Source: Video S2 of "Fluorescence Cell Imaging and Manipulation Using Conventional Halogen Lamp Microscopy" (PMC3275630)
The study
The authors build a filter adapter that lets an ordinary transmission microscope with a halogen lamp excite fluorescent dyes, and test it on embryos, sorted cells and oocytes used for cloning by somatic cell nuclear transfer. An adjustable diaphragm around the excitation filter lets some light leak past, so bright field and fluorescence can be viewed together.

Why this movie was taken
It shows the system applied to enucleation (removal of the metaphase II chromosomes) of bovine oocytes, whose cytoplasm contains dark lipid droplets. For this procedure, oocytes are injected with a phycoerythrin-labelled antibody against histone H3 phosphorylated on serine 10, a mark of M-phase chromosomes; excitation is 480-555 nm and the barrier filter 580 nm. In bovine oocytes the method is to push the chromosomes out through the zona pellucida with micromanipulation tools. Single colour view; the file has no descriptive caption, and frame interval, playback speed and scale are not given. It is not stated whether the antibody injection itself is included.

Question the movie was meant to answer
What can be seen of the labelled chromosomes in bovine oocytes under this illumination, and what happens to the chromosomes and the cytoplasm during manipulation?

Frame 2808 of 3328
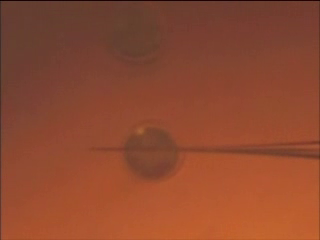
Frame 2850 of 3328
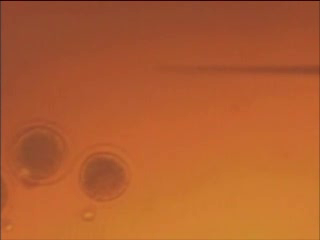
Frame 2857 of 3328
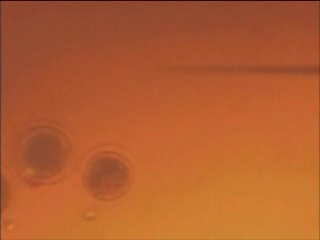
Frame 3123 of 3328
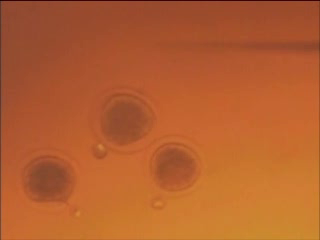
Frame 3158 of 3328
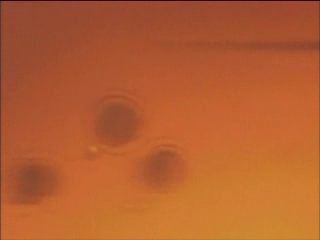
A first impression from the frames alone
A half-extruded state: cytoplasm outside the zona while the chromosomes stay at the oocyte's edge, then follow later. At 2850-2857 and still at 2946, a dark lobe lies outside the zona while the phospho-H3 focus remains at the oocyte's edge behind it. The lobe does not visibly spring back while untouched. The label is outside by 3041 and lies in a round separate body by 3123. Extrusion can therefore stop part-way, with the chromosomes held behind the opening. Possible causes are a slit offset from the spindle, a spindle larger or stiffer than the narrow opening, or cortical anchorage resisting flow. An operator judging enucleation only from an extruded lobe would have been wrong here, which is what the label guards against.

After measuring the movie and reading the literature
Tilted view mimics half-finished chromosome removal
In one cow egg that seems to have pushed out cytoplasm but kept its chromosomes, the chromosomes and the expelled blob move outward together while a needle drags the egg, so the chromosomes were probably already outside and only seemed to lie at the egg's edge.

In this procedure a bovine oocyte's labelled chromosomes are pushed through the zona in a small blob of cytoplasm. The first reader saw a blob outside while the label stayed at the oocyte's edge, and concluded that extrusion can stop part-way. The deciding test, a side view or focal series, does not exist in this film; everything below concerns one oocyte.

The appearance is real in 1 of the 3 oocytes of the last group. From 2851 to about 2995 a dark crescent protrudes beyond the zona with the bright focus inward of it; by 3055-3121 the focus lies in a round body outside. A cut before 2851 hides how this oocyte was extruded.

The proposed sequence is not supported. Chromosomes following into a waiting lobe should close the gap while the lobe stays put. Instead both move outward: focus 23.5 to 35.2 px from the ooplasm centre, lobe 32.8 to 43.6 px, correlation 0.98. Both gain contrast, as if coming into focus. This happens as the needle drags this oocyte, while the left neighbour stays still. A labelled body already outside, partly hidden over or under the rim and swung to the side, explains this best (about 80%). The paired motion is seen; the roll, about 41-48 degrees, is inferred.

Some results count against it. Focus-lobe spacing fell from 12.6 to 10.2 px, which a strictly rigid roll ending side-on would not give. The label ends on the body's oocyte-facing side, which would also fit a lobe that led its chromosomes. Ooplasm compression could not be measured reliably, so a second push advancing lobe and label together remains possible (about 10%).

Two other extrusions can be watched in progress, at about 2239-2299 and 2821-2833. In 0 of 2 does a visible lobe precede the label. In the second the focus jumps from 27.5 to 46.9 px within two sampled steps, with the needle across the oocyte; in the first the label leaves gradually, so speed does not separate the explanations.

The paper reports 100% bovine success and shows the same endpoint in Fig. 4B; chromosomes left behind are mentioned only in mouse. None of the other figures opened shows a stall. That blind removal can miss chromosomes is known: in pig, 134 of 176 were enucleated mechanically (PMC3953396). Searches found no stalled pressure extrusion. What remains is a modest viewing caution: one projection cannot place the label inside or outside.

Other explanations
1) First reader's reading, chromosomes held behind the opening and later following into a waiting lobe: about 7%. Needs the spacing to close with the lobe still; the lobe moved 10.8 px with the focus. For it: spacing did fall 2.4 px and the label ends nearest the oocyte.
2) Stalled then resumed extrusion, lobe and label advancing together under needle pressure: about 10%. It copies the paired motion. Against: the needle touches the edge rather than lying across the oocyte as in the extrusions seen. Compression of the ooplasm could not be measured reliably, so not excluded.
3) Tether stretching with the label already outside and no roll: about 3% as sole cause; may contribute, since the oocyte moved more than the body.
4) Stage drift or splice: rejected for 2857-3127 by the still left neighbour (during the shift) and steady frame differences.

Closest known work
PMC3275630 (opened, passages and figures): same method and same endpoint (Fig. 4B); retained chromosomes described only for mouse.
PMC3953396 (opened, passages): porcine enucleation; material checked by Hoechst; 134 of 176 enucleated by blind mechanical removal against 179 of 182 with a drug-induced, chromosome-containing protrusion. Same: removing cytoplasm does not guarantee removing chromosomes. Differs: aspiration, no zona-slit extrusion, no time course.
PMC3564703 (opened, passages): bovine aspiration under UV, removal confirmed in the pipette.
PMC4606838, PMC6469772: search listings only.
Left as new: nothing established; only the unproved possibility of a stall in 1 oocyte.

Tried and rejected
Ray profile along the lobe axis: failed before frame 2995 by locking onto background; unused there. Automatic tracking of the extrusion at 2137-2365: locked onto the wrong object before about 2341; only the images are used. Edge-radius compression test: too noisy. Thresholded ooplasm radius rose 19.8 to 21.2 px, but the still left neighbour's thresholded area also rose (about 1420 to 1500 px), so this is not evidence about squeezing. Lateral lobe width: weak. Tracing the middle oocyte to its own extrusion: blocked by the cut before 2851.

